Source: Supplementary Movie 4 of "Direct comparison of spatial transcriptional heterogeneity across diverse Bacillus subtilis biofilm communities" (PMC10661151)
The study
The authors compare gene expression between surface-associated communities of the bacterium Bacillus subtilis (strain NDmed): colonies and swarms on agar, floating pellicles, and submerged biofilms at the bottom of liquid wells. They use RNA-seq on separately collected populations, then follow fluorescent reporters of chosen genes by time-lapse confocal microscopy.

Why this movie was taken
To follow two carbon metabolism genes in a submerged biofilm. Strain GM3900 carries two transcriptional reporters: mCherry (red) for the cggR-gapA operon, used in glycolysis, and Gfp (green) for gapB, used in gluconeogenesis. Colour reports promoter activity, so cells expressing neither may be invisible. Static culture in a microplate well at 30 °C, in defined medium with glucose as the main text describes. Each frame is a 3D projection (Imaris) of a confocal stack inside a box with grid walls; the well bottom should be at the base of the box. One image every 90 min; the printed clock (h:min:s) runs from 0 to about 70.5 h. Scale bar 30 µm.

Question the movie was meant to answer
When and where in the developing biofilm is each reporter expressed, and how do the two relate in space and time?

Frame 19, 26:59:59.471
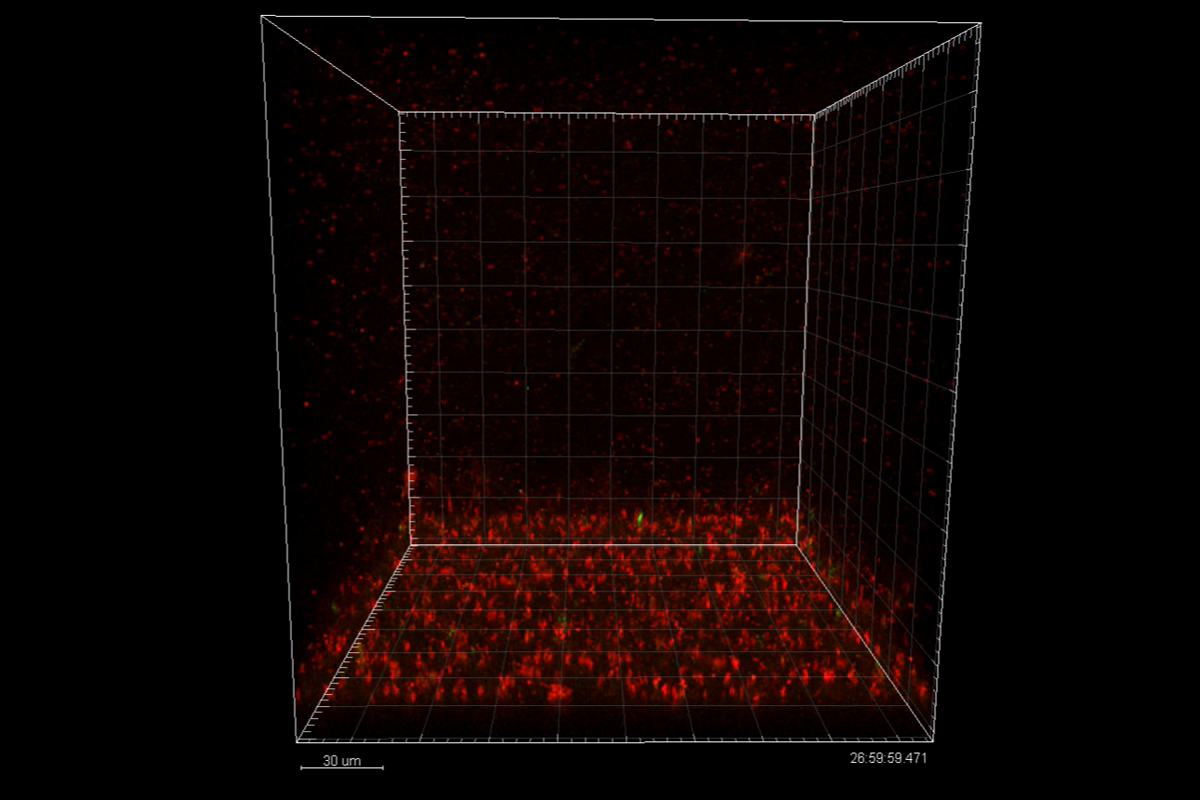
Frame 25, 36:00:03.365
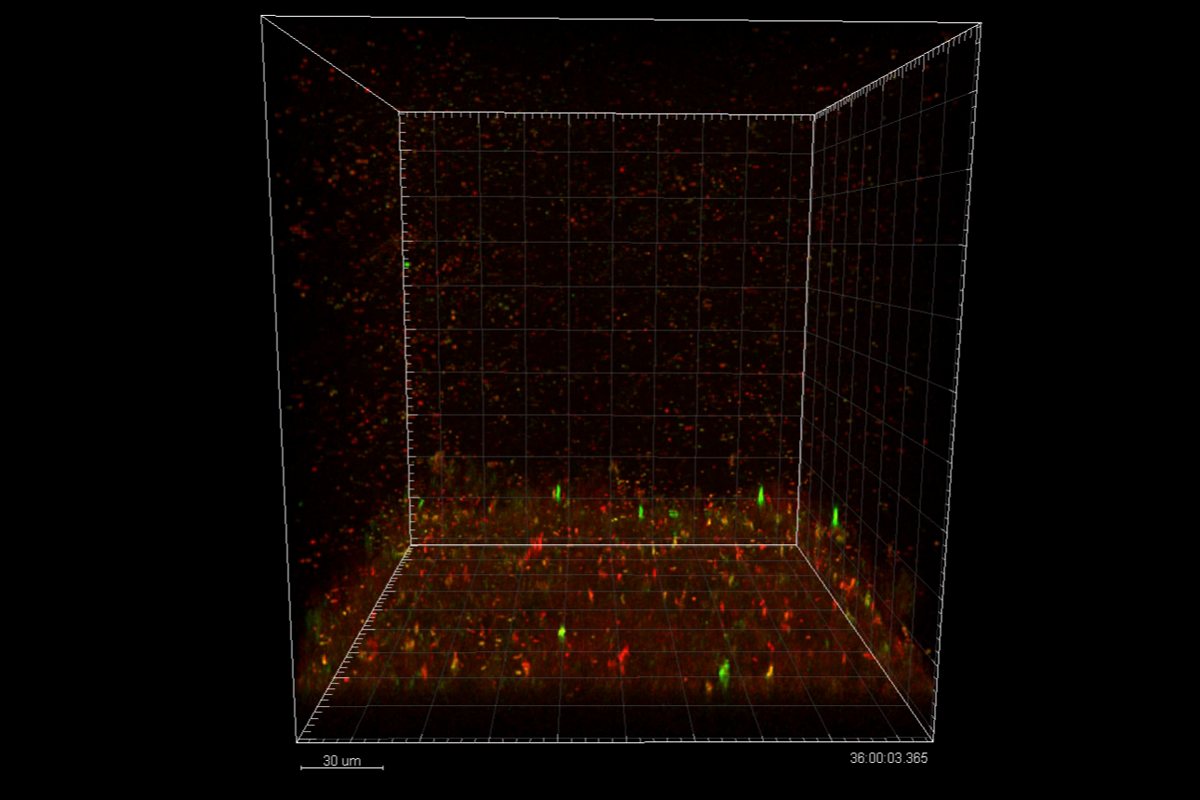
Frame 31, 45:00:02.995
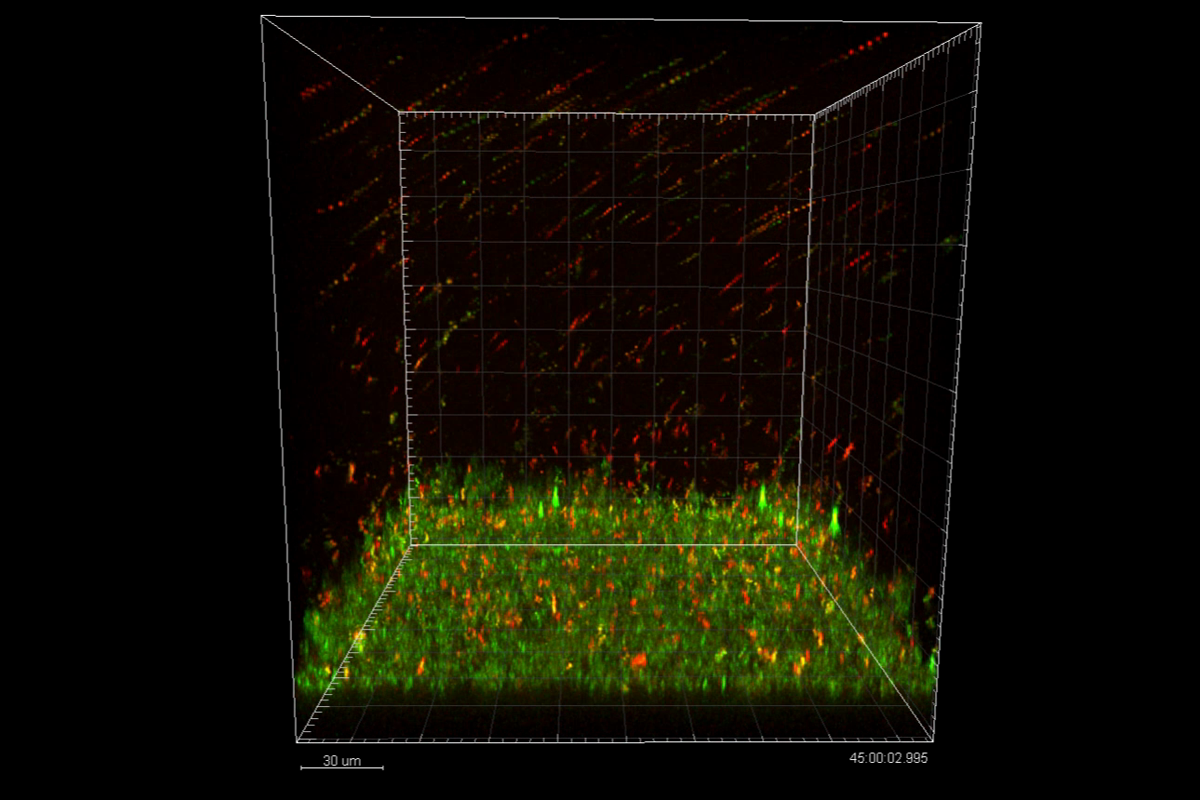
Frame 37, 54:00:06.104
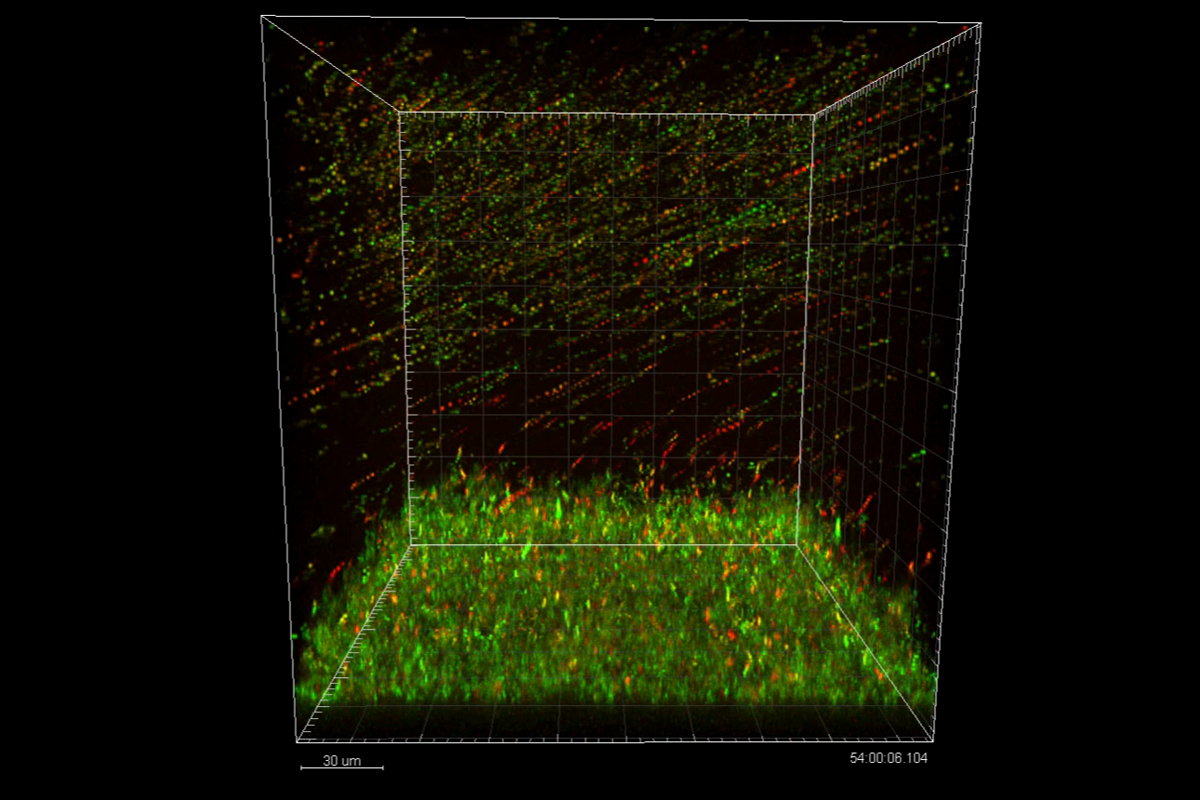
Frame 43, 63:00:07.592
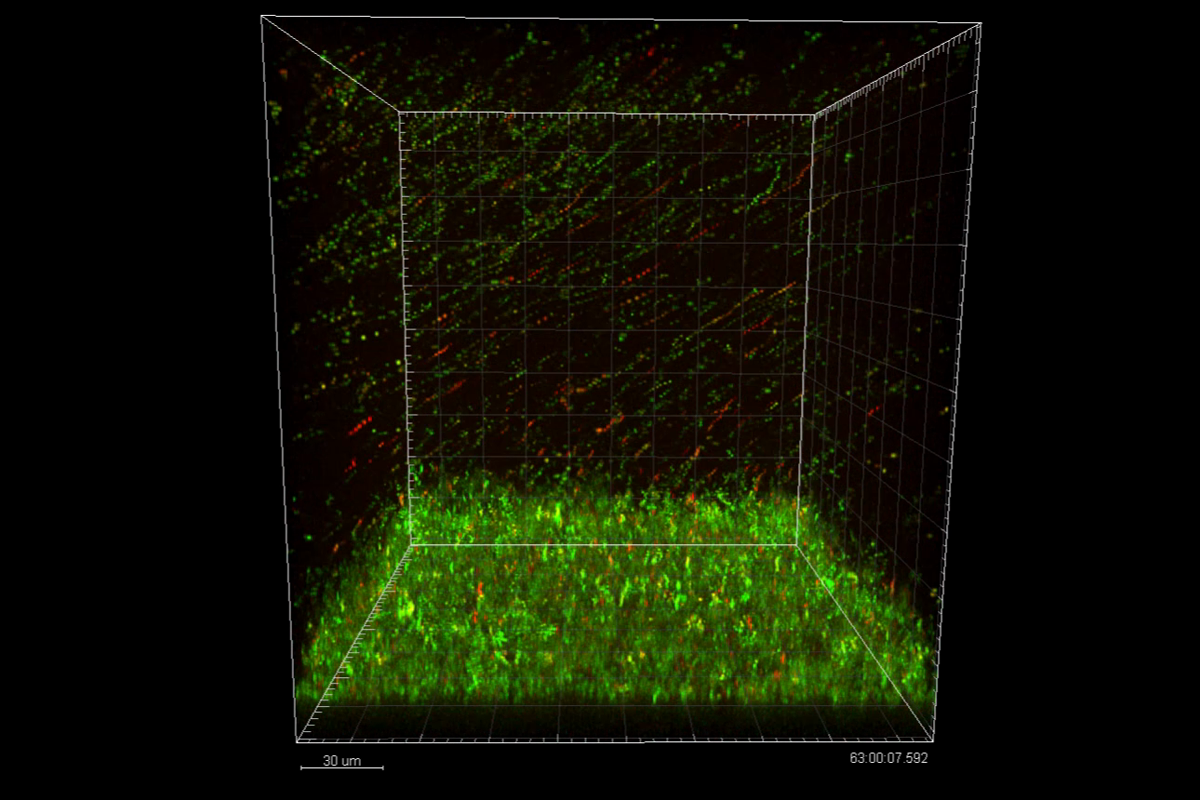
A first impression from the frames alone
The biofilm-wide Gfp rise coincides with a sudden change in the liquid. Seen: suspended cells are short dots up to about 39 h, drift in parallel streaks by 40.5 h, and are nearly gone from the lower liquid at 42 h. Gfp then spreads through residents over the whole base between 42 and 45 h, while mCherry-bright cells also increase and the liquid refills with mCherry-rich cells. Known: both fluorophores need oxygen to mature. Inference: a well-wide event such as onset of mixing, pellicle disturbance or oxygen entry may have helped trigger the rise. Part of the rise could be maturation of Gfp already made in low oxygen, rather than new gapB transcription at that moment. This would account for its speed, its lack of an obvious sweeping front, and the simultaneous gain of mCherry-bright cells, which glucose exhaustion alone does not predict.

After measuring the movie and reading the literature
Liquid change coincides with late biofilm gene switch
In one bacterial well, cells in the liquid began drifting in parallel and largely vanished just as the attached layer turned green over about six hours, but two other episodes of drifting and thinning in the same well brought no green rise, so stirring or sudden oxygen entry is probably not the main cause.

What decides the cause could not be tested: oxygen after 24 h, gapB mRNA, and the raw stacks of the other replicates. What follows concerns one well.

The coincidence the first reader saw is real. Until 39 h the liquid holds isolated dots. At 40.5 h these line up as parallel dotted streaks (coherence 0.07 to 0.45), flatter at the top and steeper near the floor, as slow shear over a fixed surface would give. By 42 h the lower liquid has lost most of its visible cells (300 at 39 h, 48 at 42 h). Gfp in the attached layer climbs from 17 to 84 between 40.5 and 48 h; 24 of 24 flat-base and back-edge tiles rise together. Display controls are flat.

The proposed cause fares worse. If oxygen had entered from above and matured a stored pool, suspended cells should brighten no later than residents, and both colours should gain broadly. Instead median suspended Gfp does not rise above its 40.5 h level until about 50 h, while base-wide mCherry is flat to 45 h. The rise is near-linear over about six hours, more like continuing synthesis. Only 1 of 3 episodes of aligned, thinning liquid (13.5-19.5 h, 40.5-43.5 h, 57 h) accompanies a Gfp rise. These tests are imperfect: early cells may have had no Gfp to mature, suspended cells may have been replaced, and spot detection sets a brightness floor. In favour of the first reader, a bright mCherry subset does gain in base and liquid, and the rise is abrupt in only 1 of 3 replicates.

The paper already reports the late increase of both reporters and a second death wave near 42 h. Movie 5, another strain, shows the liquid thinning at 41-42 h and refilling; Movie 6 clears gradually instead. Oxygen was below detection from about 5 h to 24 h. I favour, at about even odds, a late transition: carbon supply changes, suspended cells stop swimming, die or settle, and residents derepress gapB. The 1-of-3 count weakens this shared cause too. Pellicle plumes, described near 44 h in another strain and vessel, could add to it.

The general caution stands, since Gfp and mCherry under-report in oxygen-poor biofilms. In the passages and figures I read, the paper does not mention the liquid change. That change, in one well, is all that is new.

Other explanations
1. Oxygen entry maturing stored Gfp, or mixing as trigger (first reader). About 0.12 as main cause. Deciding tests (oxygen after 24 h, mRNA, oxygen-independent reporter) cannot be run here. For: streaks appear in the frame just before the rise; mCherry-bright cells gain in base and liquid (mid-liquid red 90th percentile 76 at 42 h, 138 at 45 h); pO2 is below detection from about 4-5 h to 24 h; Gfp and mCherry depend on oxygen in biofilms (PMC6037777); the ctaA respiration reporter also rises after about 36 h in its own wells; only 1 of 3 gapB replicates is abrupt, as a well-specific event would give. Against: (a) suspended cells, nearer the air, do not brighten first: median Gfp about 33 at 40.5 h, mostly 24-35 at 42-48 h, while base Gfp rises fivefold (the detection floor and replacement of cells weaken this); (b) base-wide mCherry is flat through 45 h; (c) about 6 h is longer than release of a stored pool would be expected to take (established knowledge); (d) 2 of 3 liquid episodes bring no Gfp rise (13.5-19.5 h steps 0 to -2; 57 h step -2, next -1), though early cells may hold no Gfp and any pool could be mature by 57 h; (e) the narG anaerobic reporter keeps rising after 42 h in its own wells, though it is mCherry and so oxygen-dependent itself; (f) mCherry and scattered bright Gfp cells are visible when pO2 is undetectable.
2. Pellicle dispersal or plumes stirring and reseeding the liquid. About 0.2, compatible with the favoured reading. For: published plume release at 44 h (PMC6499031); mCherry-rich cells refill the liquid at 45-51 h. Against: pellicle not imaged; different strain and vessel.
3. Stage movement or thermal convection making the streaks, unrelated to Gfp. About 0.15. For: parallel direction, persistence to 70 h, a motorised stage, 1 of 3 episodes matching. Against: does not explain the loss of cells at 42 h.
4. Display or gain change in the movie: below 0.03; controls flat. Several published kymographs do have abrupt all-height steps, so those plots are weaker evidence than the movie.

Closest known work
Nearest: PMC10661151 (source; passages and figures opened) reports the late gapB and cggR rise and the 42 h death wave. Left as new: only the liquid change in this one well and its timing.
PMC6499031 (passages opened): liquid under B. subtilis pellicles goes through streaks, plumes and a density drop, with pellicle dispersal plumes at 44 h. Same: staged changes in the liquid at a similar hour. Differs: NCIB 3610, cuvettes, 400-600 um features, no gapB and no submerged layer in the passages read.
PMC6037777 (passages opened): Gfp and mCherry under-report in oxygen-poor E. coli biofilms, mCherry more sensitive. Same concern about reporters. Differs: flow cell, constitutive reporters; the passages read show no late burst like this one.
PMC10623331 (not opened, abstract opening only): anaerobic reporters for P. aeruginosa; same caveat.

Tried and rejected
Display rescaling or saturation (flat controls). A sweeping Gfp front (24 of 24 flat-base and back-edge tiles rise together). Flow as a general predictor of Gfp: coherence versus next-step Gfp change gives Spearman -0.02, and -0.26 (p 0.09) with frames 28-31 left out; but all four steps after frames 28-31 are large (13-21 grey levels), so the local coincidence stands. Three other detected drops in the lower liquid (frames 14, 17, 21) bring steps of 0-2; that detector did not pick up the 57 h drop (225 to 149, just above its threshold), which I added from a check. Counts come from 2D projections, so they are relative. Following single red cells was too poor to say whether new bright residents landed or brightened (correlations 0.38 or less).

